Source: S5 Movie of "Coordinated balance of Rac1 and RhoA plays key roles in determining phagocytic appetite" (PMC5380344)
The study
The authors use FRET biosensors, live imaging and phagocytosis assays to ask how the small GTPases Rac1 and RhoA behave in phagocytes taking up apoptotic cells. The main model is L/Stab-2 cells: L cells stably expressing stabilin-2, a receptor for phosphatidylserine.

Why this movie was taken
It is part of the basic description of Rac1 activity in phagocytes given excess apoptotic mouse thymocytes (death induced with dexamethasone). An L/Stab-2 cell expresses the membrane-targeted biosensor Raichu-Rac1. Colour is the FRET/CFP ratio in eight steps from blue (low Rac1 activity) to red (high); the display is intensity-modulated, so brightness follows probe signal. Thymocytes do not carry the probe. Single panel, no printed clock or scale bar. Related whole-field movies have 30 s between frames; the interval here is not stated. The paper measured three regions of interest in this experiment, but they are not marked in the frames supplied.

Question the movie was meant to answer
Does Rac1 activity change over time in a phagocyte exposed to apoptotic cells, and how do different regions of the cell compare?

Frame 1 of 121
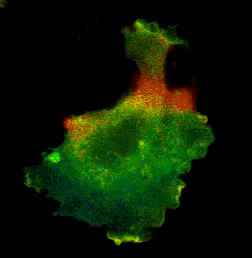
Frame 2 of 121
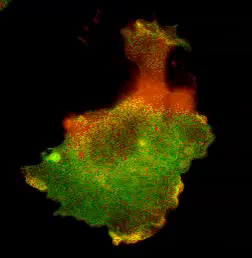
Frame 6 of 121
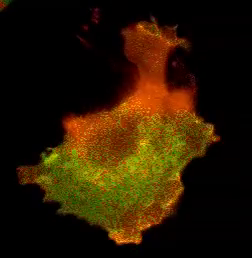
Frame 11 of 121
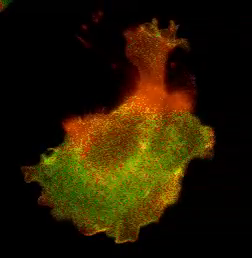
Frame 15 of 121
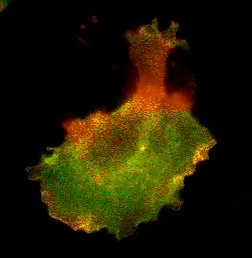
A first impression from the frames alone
The highest-ratio zones have diffuse borders and decline alongside off-cell high-ratio specks. Seen: the neck base, shoulder and flank have diffuse, blocky edges that blur beyond the sharp cell outline. Specks away from the cell also carry high ratio, are clear by frame 2 and fade over roughly the first half, while the hot zones shrink over the same period. Known: the thymocytes carry no probe, but dying cells can autofluoresce, and ratios are unreliable where signal is low. Inference: a shared source such as out-of-focus thymocyte autofluorescence bleaching over time could explain both, so the region with most 'active Rac1' may partly report where thymocytes sit. If so, it would mark contacts by accident. Real sustained Rac1 activity remains possible.

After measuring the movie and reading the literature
Red Rac1 zones spill beyond the cell edge
In one filmed phagocyte, the areas that look richest in active Rac1 spill several micrometres past the cell edge, and that spill brightens and fades with specks of debris and with the whole cell's colour, so part of the early display is probably stray light, but whether it comes from the dying cells is untested and the hottest zones outlast it.

What cannot be tested comes first: without raw CFP and FRET images, brightfield, probe-free cells or a binding-dead probe, the source of the stray signal is unknown. The main evidence is one cell.

What is seen. At frame 6 red signal extends 12-16 pixels (5-6.5 um) beyond the left of the neck; at the lower edge it is gone by 12 pixels. Red specks about 1.8 um across appear together and persist at most to frame 63. The specks do not merely fade: they rise about nine-fold and the halo 6.5-fold by frames 6-8, and both halve 7-8 frames later. This rules against bleaching as the only cause.

The hot zones follow this only partly. During the first 31 frames neck and flank change with the off-cell light (r about 0.8), the shoulder hardly. After frame 6 none does. Neck and flank red halve after 34 and 26 frames and are already hot in frame 1.

Off-cell red tracks the colour of the whole cell in 3 of 6 movies: the main one and both fresh-thymocyte controls, frame-to-frame r 0.80-0.92. In the three other apoptotic movies it does not. From frame 1 to 6 brightness rises by a near-constant amount, unlike S1 and S3.

What speaks against the artefact reading. S1, S3 and S6 rise without off-cell signal; S6 also has a positive intercept. The far lower body brightens by a similar constant without visible glow beside it, so local glow cannot explain the whole flush. S1 Fig shows a sharp, hot flank and neck in a cell given PS liposomes, and a Rac1-GTP pulldown rises. Real Rac1 activity is therefore likely a component of the persistent zones.

What speaks against thymocytes as the source: speck size, fixed positions, absence in 0 of 2 fresh but 3 of 3 other apoptotic movies, and off-cell specks in a thymocyte-free S1 Fig row.

Conclusion. Off-cell spill and specks are most likely stray or low-signal ratio artefact (about 80%); that it inflates the early flush is even odds; that it explains most of the hot zones is unlikely (about 20%). Contact mapping by prey light is about 7%.

The paper prints the red zones in Fig 2D but measures three lamellipodial regions elsewhere, so its oscillations do not rest on them; the first peak in Fig 2E might be affected. PMC8418531, which I opened, describes this artefact class. What remains is a caution about three published movies, not a biological finding.

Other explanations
1. Thymocyte autofluorescence (first reader): about 15% as main source. For: shoulder patch is about 20 px (8 um), roughly cell-sized; 438 excitation with 542 emission would admit flavin-type light (a check plus established knowledge). Against: specks are about 1.8 um and appear together in place; 0 of 3 other apoptotic movies show them and 2 of 2 fresh ones do; off-cell reddish specks and streaks also appear in 1 of 4 liposome rows of S1 Fig (PS liposome, RhoA), with no thymocytes.

2. Bleaching of a shared source: under 10%. Against: 6.5- to 9-fold rise first, and halving 7-8 frames after peak versus 34 and 26 for neck and flank.

3. Real Rac1 activity in a thick neck and flank, with spill as widefield blur: about 30% as full account of the persistent zones, likely (about 70%) as a component. For: points d-f. Against: halo nearly vanishes while the zones stay.

4. Background-subtraction or dim-pixel ratio error, included in the best explanation. For: edge-fringe colour differs by movie, orange in S4, bluish in S3; no background step in the Methods passage.

5. Focus change on addition: about 15%. For: texture falls at f2-11 and early in S2. Against: edge spill does not track cell colour in the main movie (r=0.08).

6. CFP/FRET misregistration: under 5%. Halo lies on both sides of the neck and up to 16 px wide.

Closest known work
PMC8418531 (opened, passages): nearest. Background subtraction and division by weak signal create false ratio gradients at cell edges; widefield out-of-focus light falls unevenly outside the cell. Same: the artefact class. Differs: other biosensors, no phagocytosis, no transient. Left as new: only that this published movie and two controls show it, as a transient after cell addition.

PMC5380344 (source, opened): prints the hot zones without comment.

PMC6468510 (search abstract only): FRET-channel emission overlaps variable cellular autofluorescence; different assay.

PMC10293741 (search abstract only): Rac-FRET imaging in neutrophils including phagocytosis; abstract says nothing on prey light.

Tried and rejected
- Bleaching as the only cause: rejected, the signals rise first.
- My first claim that off-cell light and hot zones are unrelated: narrowed. The zero correlations covered f6-90 only; including the rise, neck and flank follow it, shoulder hardly.
- Corner-cell, body and nucleus correlations over f6-90: only some exceed the shift null. Body passes for specks and marginally for halo, fails for the area right of the neck; corner cell just fails for specks, passes for the other two.
- Local glow as the cause of the whole-cell flush: not supported, far body shows a similar intercept.
- Additive intercept as a clean marker: weakened by S6. Later main-movie pairs give RMA -18.5 to +9.4 with r 0.36-0.76.
- Hue-versus-brightness test for an offset: inconclusive, ratio already depends on brightness at f1 and hue saturates.
- Defocus alone: edge spill does not follow.
- True ratios from colour: not attempted, ratio range unknown and chroma compressed.
- Literature on thymocyte autofluorescence: nothing specific among returned titles and openings.

